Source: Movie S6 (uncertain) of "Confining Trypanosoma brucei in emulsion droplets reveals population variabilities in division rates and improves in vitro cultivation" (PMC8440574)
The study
The authors enclose single bloodstream-form T. brucei brucei (strain 427 90-13) in water-in-oil drops of 0.2, 0.5 or 2 nL, keep them at 37 °C with 5% CO2, and follow the parasites in individual drops over time.

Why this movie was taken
It is one of nine short recordings (three drop sizes, each at 0, 24 and 48 h) used to judge survival from movement. Drops of culture medium in fluorinated oil lie in a monolayer in a sealed glass chamber 60 µm deep. Loading averaged 0.175 cells per drop, so many drops are expected to be empty. Single panel, greyscale transmitted light, x10 objective, no fluorescent marker, no drug. No printed clock or scale bar; frame interval unknown, and many frames in the file are repeats.

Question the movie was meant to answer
At this incubation time, which drops contain trypanosomes, how many, and are they moving?

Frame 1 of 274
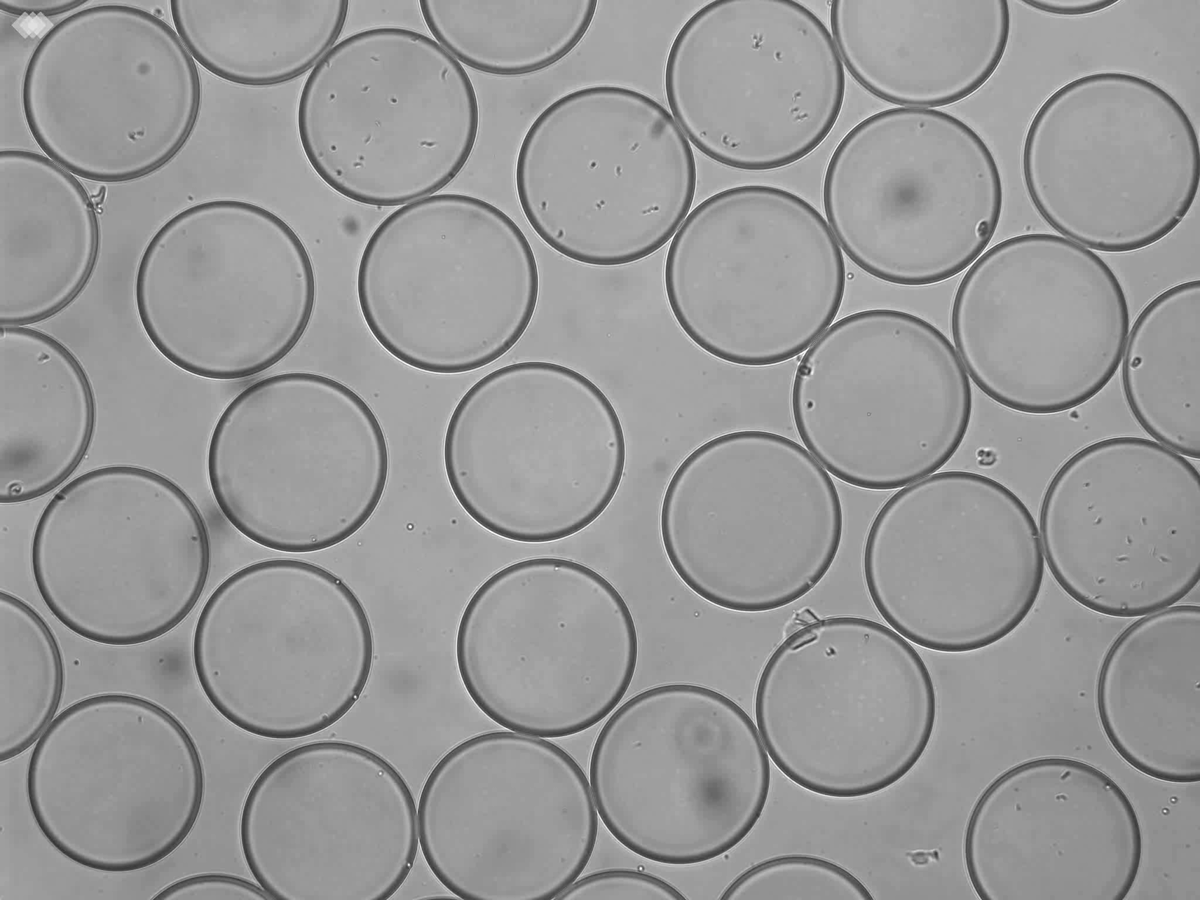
Each drop is a sealed culture chamber in which bloodstream-form *Trypanosoma brucei* must live on the medium trapped with it. The parasite swims by beating a single flagellum attached along its body. In culture this form gets its ATP almost entirely from glycolysis and doubles in about 7 h (6.8 h in flasks, PMC2781010), so a founder's descendants share a finite glucose supply and accumulating waste. The recording tests which drops still hold trypanosomes, and whether continued flagellar beating shows they are alive.

Most drops contain no recognisable parasite, as expected when about 84% should receive no founder. Three drops along the top and one at the right hold groups of slender or bent bodies: six in the middle upper drop, besides an inert particle near its edge, and about 11-14 in each of the others. Another recording of these same drops, apparently from the start of incubation, shows one moving cell in the left upper and right-hand drops and one, perhaps two, in the right upper one. The groups are therefore probably clones after three or four divisions, about a day's growth. Two lower-right drops hold only one and two candidate cells, and an upper-left drop a close pair.

Compared with the paper's smaller drops, these fit 2 nL rather than 0.5 nL, about 220 µm across, with the longest cells near 20 µm. A single frame cannot show motility or viability.

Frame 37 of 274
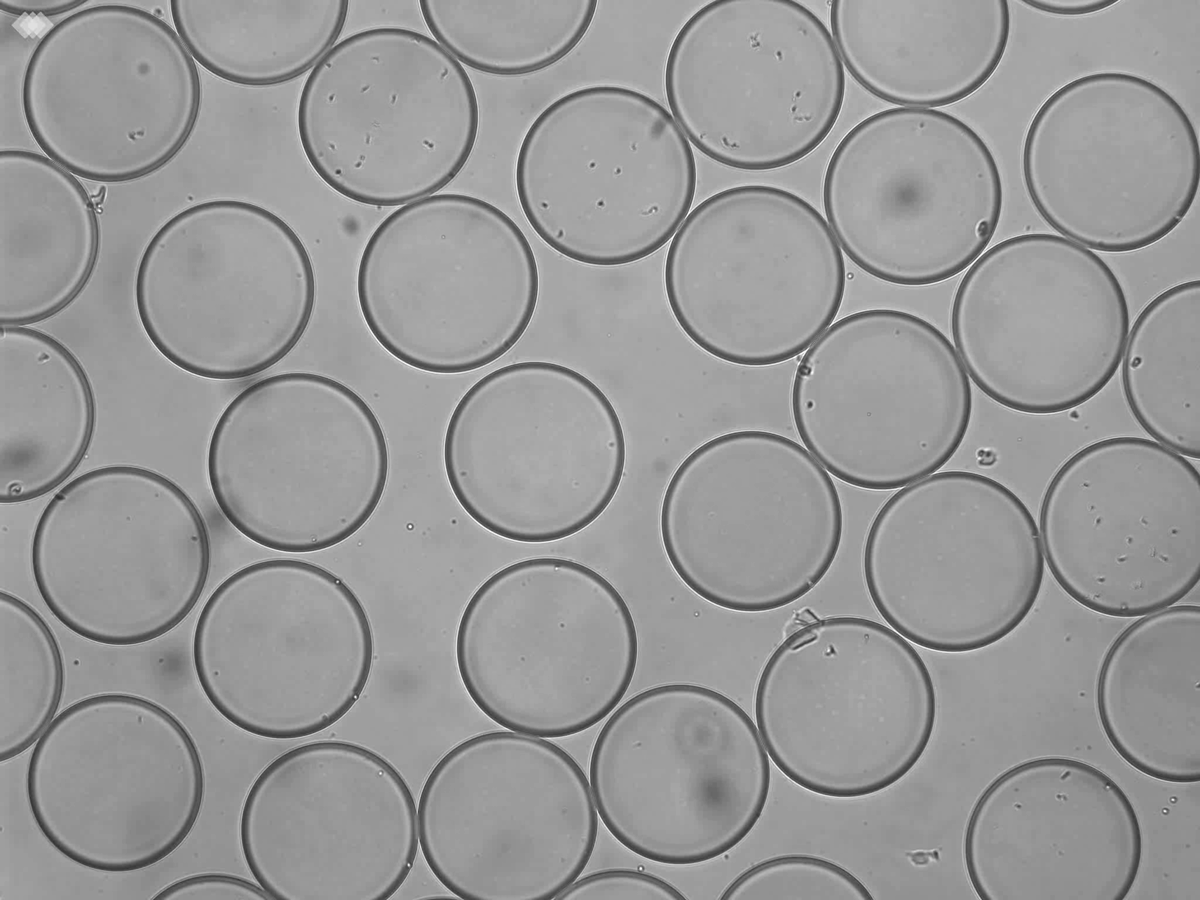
The trypanosomes in the populated drops are probably alive, with flagella beating, but they wriggle on the spot rather than swimming across the drop. In the three upper drops and the right-hand one, many bodies change bend or orientation between frames while staying well within a body length of where they began. The drop edges and the debris in the oil hold still, so neither drift nor flow accounts for this. Repeated bending also fits an active flagellum, which flexes the attached cell body, better than Brownian jostling.

In other work, fewer than a third of bloodstream forms swim persistently in standard culture medium, many tumbling instead, and obstacles the size of blood cells restore forward swimming (PMC3499580). Settling onto the drop floor or falling energy supply could also limit travel, and this interval cannot separate these.

The sparse cells are active too. In the lower-right drop one body goes from slender to a compact spot and its neighbour changes its two-lobed outline, and the single bent cell in the next drop flexes beside still debris. The close pair in the upper-left drop does not change. No cell visibly completes division.

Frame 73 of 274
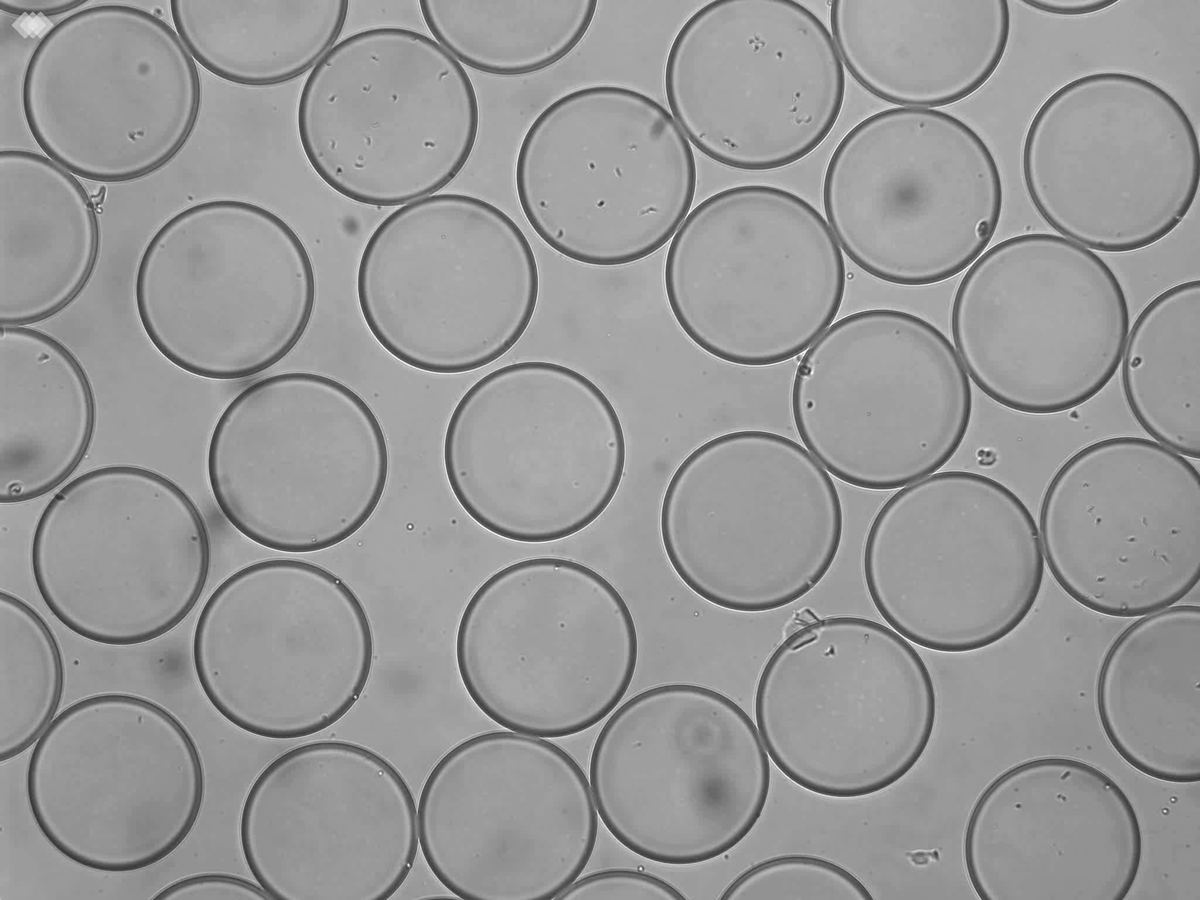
The trypanosomes in the populated drops keep flexing in place, so flagellar motility persists but still produces almost no net travel. In the two neighbouring upper drops, individual bodies alternate between straighter and more bent postures while keeping the same neighbours. The right-hand clone also changes posture slightly. This weakens the idea of a brief pause between swimming runs, but not tumbling, settling on the drop floor or low energy supply. The frames sample postures and cannot give a beat frequency.

All six cells of the middle upper drop move, while the compact particle near its lower-left edge never does. Clones of about 6-14 fit three or four divisions, roughly a day of unrestricted growth from single founders at about 7 h per cycle, so nothing in these drops requires a lag or a loss of cells if this is the 24 h recording. The one- and two-cell drops must then have divided late, or not at all. Their cells keep changing shape, so slow growth there does not mean death. No division is visible.

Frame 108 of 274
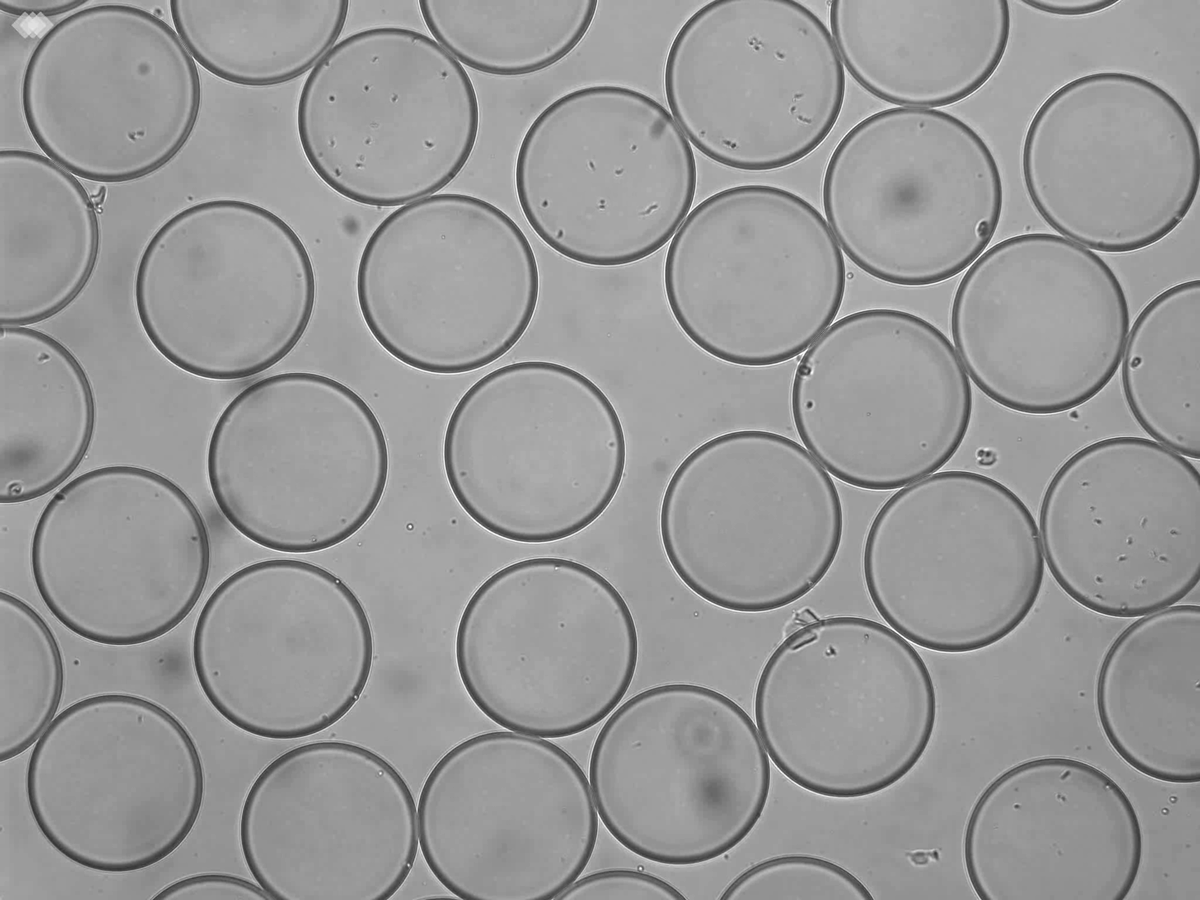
The trypanosomes keep beating and turning in place, and their confinement looks three-dimensional. In the upper and right-hand clones, bodies bend and reorient without leaving their places. Cells differ in sharpness: most are dark and crisp, while a few in the left upper and right-hand clones are pale, probably because they lie at another height or tilt differently. The pale cells stay pale and the crisp ones crisp, although the chamber is 60 µm deep and a x10 objective should blur cells that swim far up or down. Each cell therefore seems to hold its own height, as expected for parasites resting on a surface, though not all at one level. Low ATP could still contribute by weakening the beat.

The middle upper drop keeps its six cells. The long cell on its right unbends from a W shape into a nearly straight rod, and the cell below centre changes from a level to an upright two-lobed outline, so a single flexing trypanosome can look like two bodies.

The close pair in the upper-left drop stays fixed like debris. The lower-right cells go on changing outline.

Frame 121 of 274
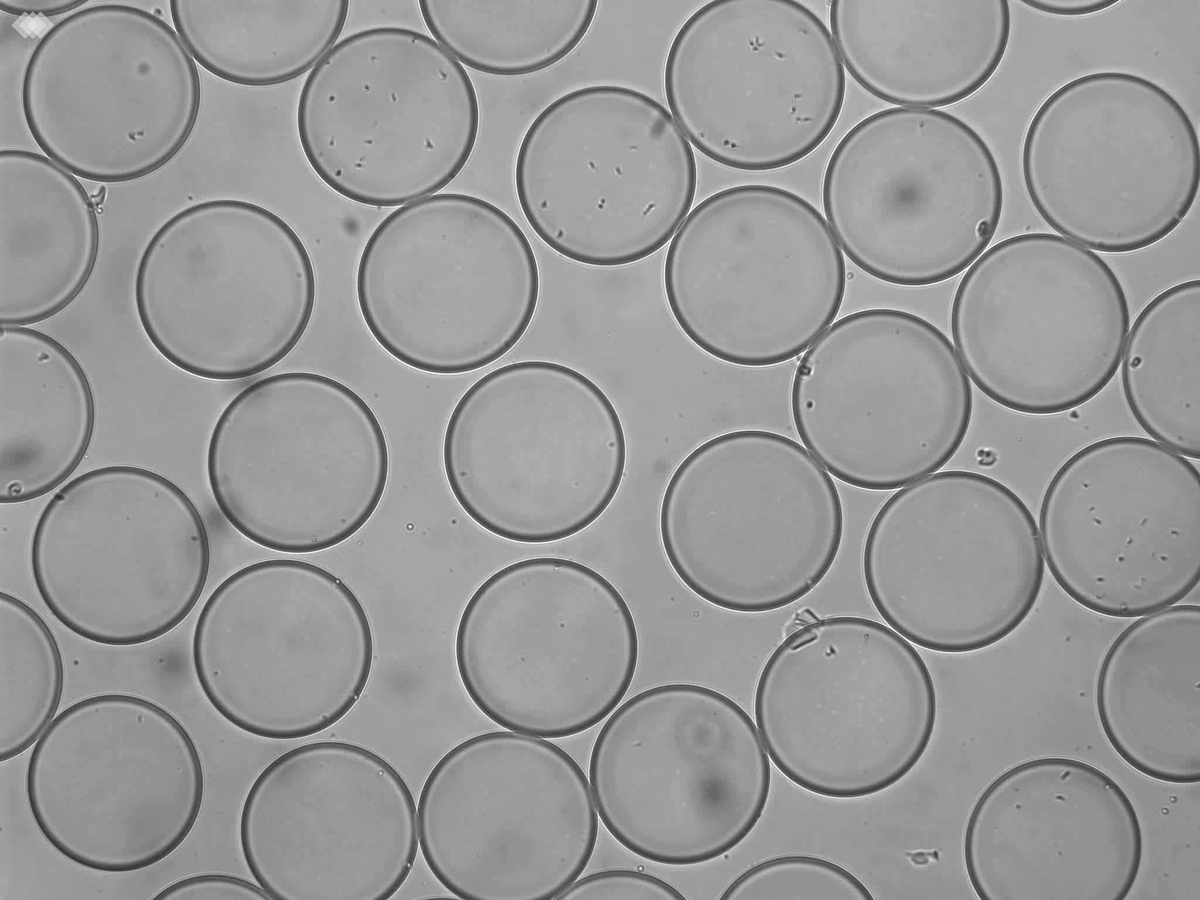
The trypanosomes continue flexing without travelling, and one now reorients clearly: the long cell at the right of the middle upper drop swings from a slanting rod to a steeper, kinked posture about the same centre. The cell below the centre of that drop stretches into a longer two-lobed body. In the upper-right and right-hand clones, other bodies change bend or tilt while keeping their places and neighbours, and particles elsewhere hold still. Turning about a fixed centre fits a beating flagellum on a cell that gains no forward thrust.

The spacing of the cells hints at the past. The start-of-incubation recording shows single moving cells in the left upper and right-hand drops, yet their probable descendants now lie scattered. They must have separated after division, so they probably swam or drifted further earlier and then settled, though handling of the chamber could also have stirred them apart.

The pair in the upper-left drop again shows no change. In the lower-right drop the two-lobed cell closes into a smooth arch, so it is active. No division is visible, as expected if this short recording covers only a tiny part of a cell cycle.

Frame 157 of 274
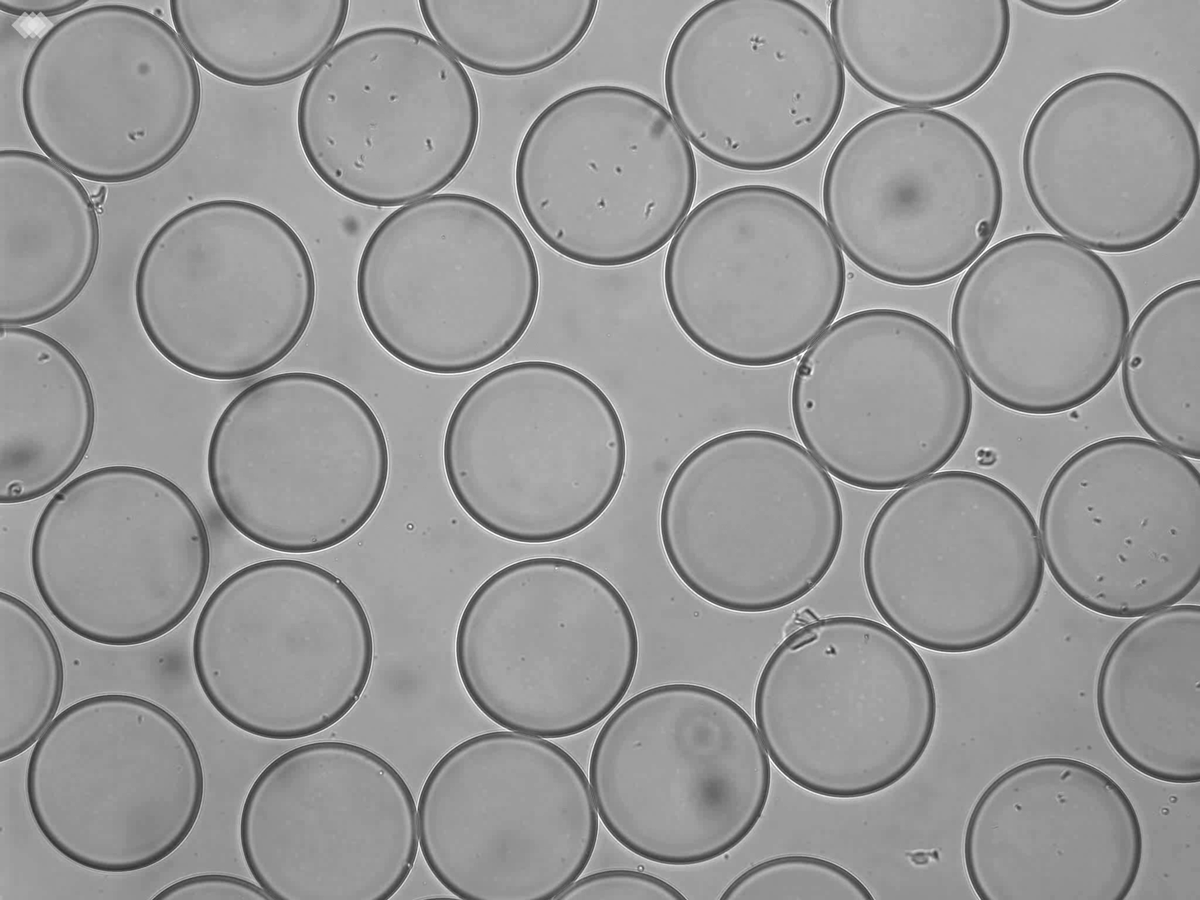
The trypanosomes are still flexing and turning on the spot. The clearest activity is in the middle upper drop, where each cell moves on its own. The cell near the left edge lengthens and bends as it changes tilt, and the two-lobed cell below the centre folds into one compact spot. The long cell on the right goes on turning, from an oblique S to nearly upright with a hooked end. Jostling or flow would not easily bend one body while its neighbours stay in place, so flagellar beating remains the best explanation.

That long cell remains one continuous, wavy body about 20 µm long, the usual length of a single bloodstream trypanosome, so one twisting cell is the simplest reading. Daughters in late cytokinesis, which in this form stay joined near their posterior ends (PMC4159584), are not excluded, but nothing separates here. Folding like that of the lower cell can make one trypanosome look like one spot or two, so counts are approximate in both directions.

The upper-left pair shows no activity, whereas the lower-right cells and the single cell in the next drop keep changing shape.

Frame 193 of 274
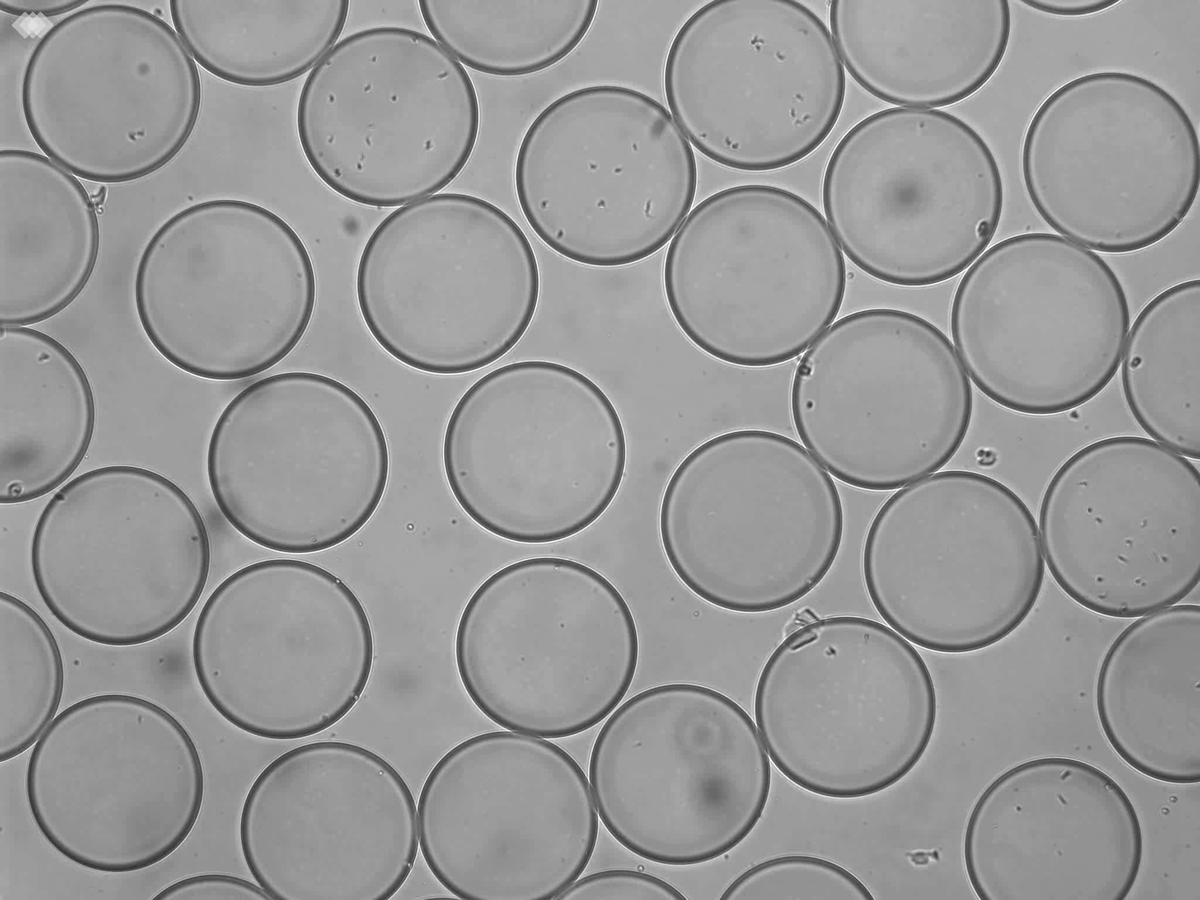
The trypanosomes still flex and turn within a fraction of a body length, so at least some retain the ATP needed to drive dynein in the flagellum. In the middle upper drop, the central bodies change outline while keeping their places. The long cell on the right stays upright and passes waves along its body, now wavy, now a single arc, now an S, without breaking in two, which favours one cell over two in contact. Small spots inside neighbouring drops without recognisable parasites stay put, which further argues against flow within the drops.

Crowding could play a part. Six to fourteen cells in 2 nL make about 3-7 million per mL, while a bulk culture of strain 427 levelled off at a little over 3 million per mL (PMC2781010). These clones could therefore be nearing stationary phase, with glucose falling and acidic waste rising. Yet single founders in the start-of-incubation recording also flexed within about 5 µm of one place, so poor travel does not need crowding or spent medium. The sparse lower-right cells still move; the upper-left pair does not.

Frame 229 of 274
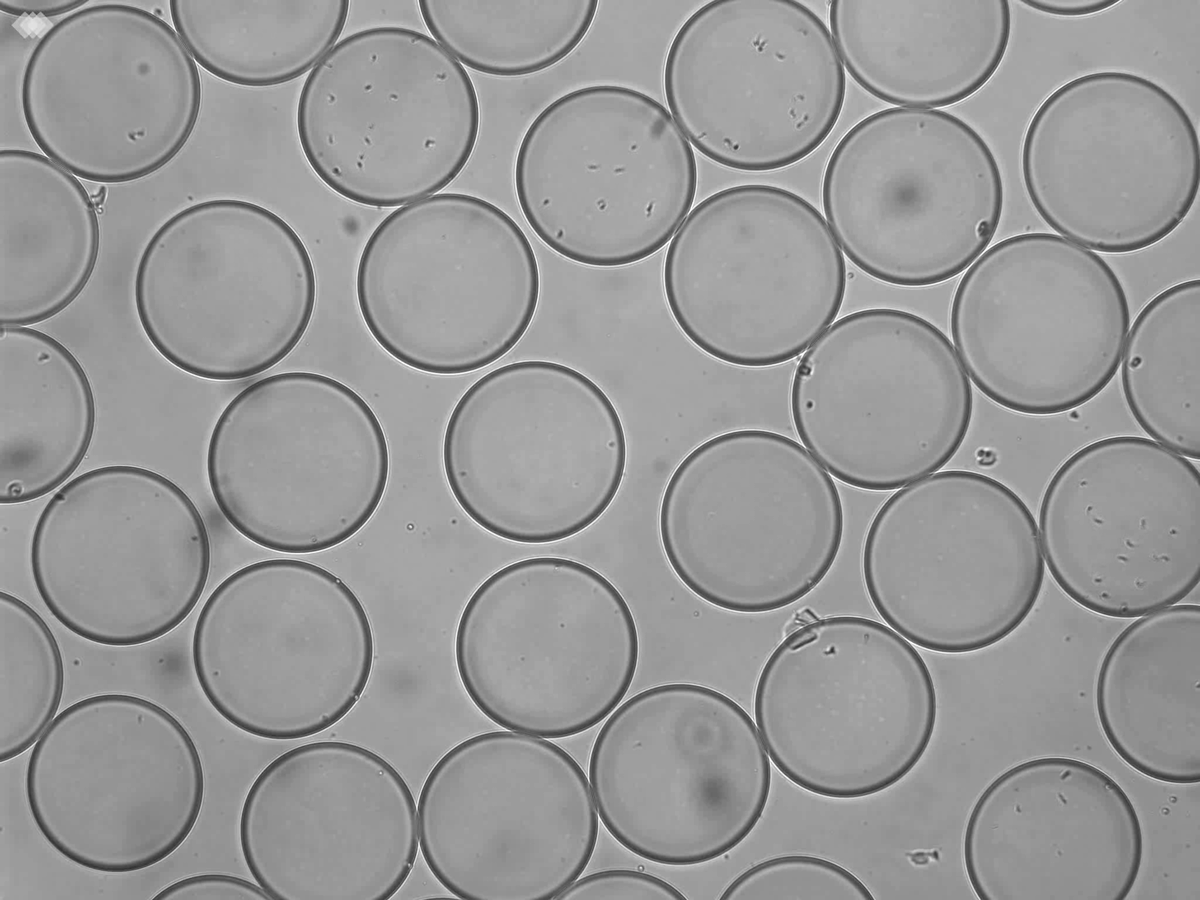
The trypanosomes are still beating, and this interval shows single cells passing through very different postures without leaving their places. In the middle upper drop, the two central bodies go from compact to longer, nearly level outlines. The cell below them draws out and then curls into a hook or small loop, while debris and neighbouring drops stay still. Some compact shapes are probably parasites bent double or tilted end-on, so outline alone says little about health or cell-cycle stage.

The long right-hand cell in that drop pulls from an S into a straighter line, still as one body. This again favours one twisting cell over a chance contact, and no separation shows late cytokinesis.

The right-hand clone also reorients locally, several bodies now appearing longer and curved. Bending this deep argues against complete energy exhaustion, though not against a weakened beat. In the lower-right drop, the two-lobed cell straightens into a rod, and the single cell in the next drop opens into a curve and closes again. The upper-left pair shows no activity.

